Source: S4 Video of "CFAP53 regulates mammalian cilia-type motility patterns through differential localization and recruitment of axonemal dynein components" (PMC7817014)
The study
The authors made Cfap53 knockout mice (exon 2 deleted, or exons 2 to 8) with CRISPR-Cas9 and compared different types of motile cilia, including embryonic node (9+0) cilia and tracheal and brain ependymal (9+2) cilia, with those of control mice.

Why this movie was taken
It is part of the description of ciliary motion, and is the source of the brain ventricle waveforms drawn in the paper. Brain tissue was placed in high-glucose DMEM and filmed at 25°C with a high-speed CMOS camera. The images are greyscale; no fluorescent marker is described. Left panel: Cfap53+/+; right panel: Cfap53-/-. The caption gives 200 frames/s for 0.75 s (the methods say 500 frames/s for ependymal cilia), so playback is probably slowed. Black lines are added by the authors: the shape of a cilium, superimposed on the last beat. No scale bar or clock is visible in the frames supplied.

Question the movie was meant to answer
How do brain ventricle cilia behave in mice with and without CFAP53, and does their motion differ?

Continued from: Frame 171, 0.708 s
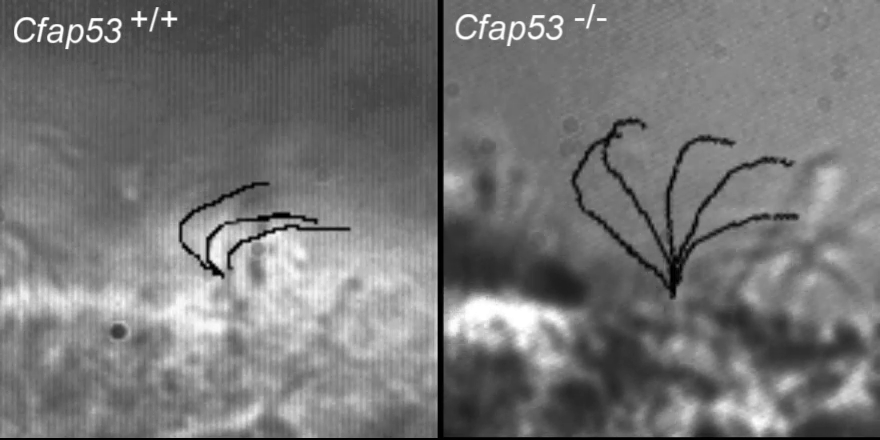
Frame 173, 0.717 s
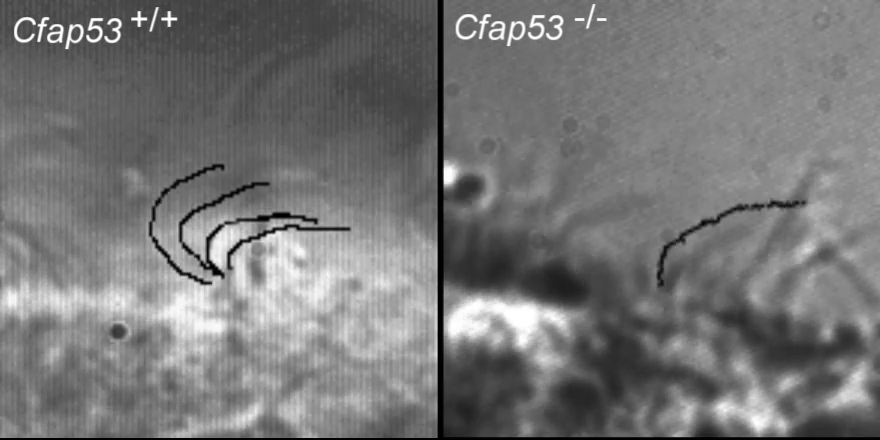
The traced knockout cilium has probably ended its swing and begun its return. The authors clear the earlier fan at 0.712 s and draw a new outline from the same base, then redraw it slightly offset at 0.717 s: its lowest part stands nearly upright and bends sharply into an outer part still leaning toward the right-hand tuft. The base has probably reversed while the outer shaft lags, much as in the control at 0.671 s, so base-first switching of doublet sliding seems to survive without CFAP53. The offset leaves a neighbouring cilium possible. This knockout swing lasted roughly 0.04 to 0.05 s, against 0.10 to 0.12 s for the control, which favours a faster knockout beat, if both panels were recorded at the same rate.

The traced control cilium is still recovering. Its lower part leans farther from the dome, and its sharp bend has opened into a broad curve farther out, lifting the outer part. This fits continued bend travel toward the tip; after about 0.046 s of return, it has not fully extended.

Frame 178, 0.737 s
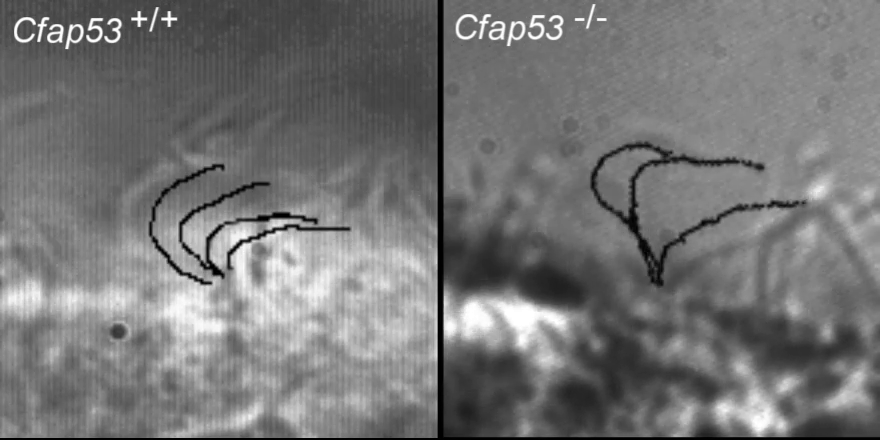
The traced knockout cilium is returning with a base-first curl, so a shaped recovery stroke survives without CFAP53. From one base, its lower part leans toward the other tuft by 0.725 s while its outer part stays nearly parallel to the surface. The main bend moves from near the base to about mid-shaft, then by 0.737 s opens into a broad hook, probably as new basal doublet sliding pushes the older bend tipward. In the right-hand tuft, a shaft likewise stands upright at its base with its outer part bent over.

This posture looks like the cilium's first outline at 0.662 s, but it is moving the opposite way, so the cycle is not yet closed. About 0.075 s has passed since that outline, so a beat must take longer, which fits the 0.09 to 0.10 s at which postures between the tufts have been recurring. The control had already needed 0.167 s to get from its first outline (0.550 s) to mid-return (0.717 s). The knockout therefore appears roughly twice as fast, with one cilium each and assuming equal recording rates. Control shafts now extend above the dome, but the retained outlines do not show which is the traced one.

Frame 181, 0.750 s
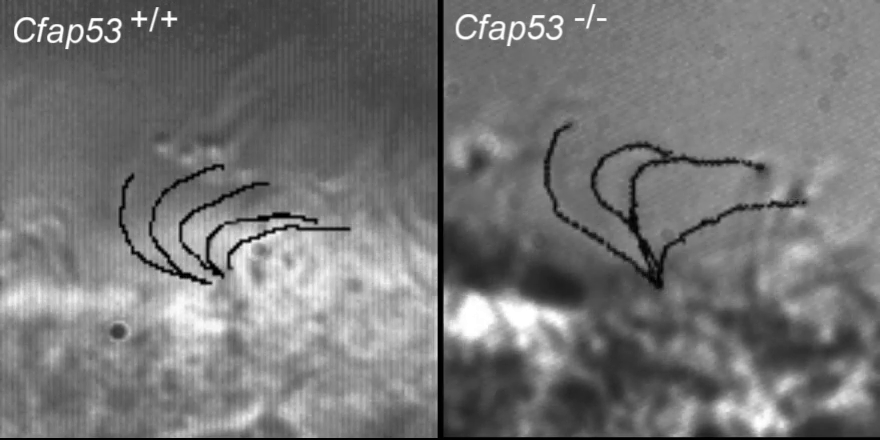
Both traced cilia are near the end of the curled return, and they end in the same shape: the lower part leans low, away from the earlier swing, while the outer part has risen off its hook and stands nearly upright with only the tip still curved. The control reaches this by 0.742 s and the knockout by 0.750 s. Basal doublet sliding has probably carried the lower shaft across while the older bend relaxes tipward, so a two-part, base-to-tip beat survives without CFAP53.

From swing start to this point, the knockout took about 0.09 s and the control about 0.19 s. The ratio is roughly twofold, with both halves shorter in the knockout. Losing outer arms usually slows beating while leaving the waveform nearly normal, as in zebrafish sperm without the docking protein Armc4 (PMC10139691), so a faster knockout would be unexpected. Unequal recording rates or local differences between tissue samples must be ruled out before calling the knockout faster.

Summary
Ependymal cilia use dynein-driven sliding of doublet microtubules, converted into bending, to move fluid along the ventricle wall. Cilia of both genotypes are built and motile. Knockout cilia sweep and reverse from 0.025 s, and the right-hand tuft then repeats the same sequence of postures every 0.08 to 0.085 s throughout the movie (for example 0.025 and 0.113 s, or 0.400 and 0.483 s), about 12 beats per second in label time. Control cilia alternate low, curled phases with extended ones (near 0.18, 0.38 and 0.54 s), but no clear common repeat stands out.

The tracings then follow single cilia. The control rises and swings over the dome (0.550–0.650 s), then returns curled (0.671–0.742 s). The knockout swings across (0.662–0.700 s), then returns (0.712–0.750 s). In both returns the lower shaft moves first and the bend shifts tipward, probably because sliding switches sides near the base. Neither trace clearly closes a cycle, but one beat takes about 0.09 s in the knockout and 0.19 s or more in the control, in label time.

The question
The movie answers partly. It clearly shows that brain cilia without CFAP53 still beat regularly, with wide bending and a curled return: see 0.113 and 0.571 s, and the tracings at 0.688 and 0.750 s. So CFAP53 is not essential for motility here. The order of shapes in the two traced beats is much the same, including how strongly the shaft is bent in mid-swing (control 0.621 s, knockout 0.688 s).

Whether the rate differs is less certain. In label time the knockout is about twice as fast, and another control ependyma recording from this study, also labelled 200 frames/s, repeats only about every 0.24 s. But wild-type mouse ependymal cilia have been reported to beat at 10.7 Hz at ambient temperature (quoted in PMC3555703), well above the roughly 5 Hz seen here. If the control was filmed at the 500 frames/s given in the methods and the knockout at 200, the two would beat at about the same rate. With that conflict, one traced cilium per genotype and no scale bar, neither a frequency nor an amplitude difference is established. Dynein content and fluid flow were not shown.

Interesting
1. The traced knockout cilium sweeps a narrower arc: its lower half turns through about 80 degrees, against about 105 degrees in the control. A smaller sweep could weaken the push on fluid, and an independent Cfap53 knockout developed hydrocephalus in 8 of 25 mice (PMC8195676). Confidence is low: one cilium each, seen in projection. Tracing many cilia, with bead-flow measurements, would test this.

2. Compact bright or dark spots recur at knockout shaft ends (0.000, 0.192 s), and bright spots also appear above the control dome (0.192, 0.750 s). Tips may bend along the viewing axis in both genotypes, although rat ependymal cilia leave their beat plane by only about 12 degrees (PMC3555703). Confidence is low to moderate; swollen tips or attached particles could look similar. Fast multi-plane imaging and scanning electron microscopy would separate these.

3. Knockout groups keep different rhythms: about 0.085 s in the right-hand tuft, 0.075 s in the other tuft, and 0.09 to 0.10 s between them. Cilia within a tuft hold a common pace, but neighbouring groups probably drift in and out of phase. This could be normal variation between cells or weakened coordination. Confidence is moderate for the rates and low for the cause, because the control shows too few cycles to compare. Longer top-view phase maps in both genotypes, with basal-foot orientation, would test it.

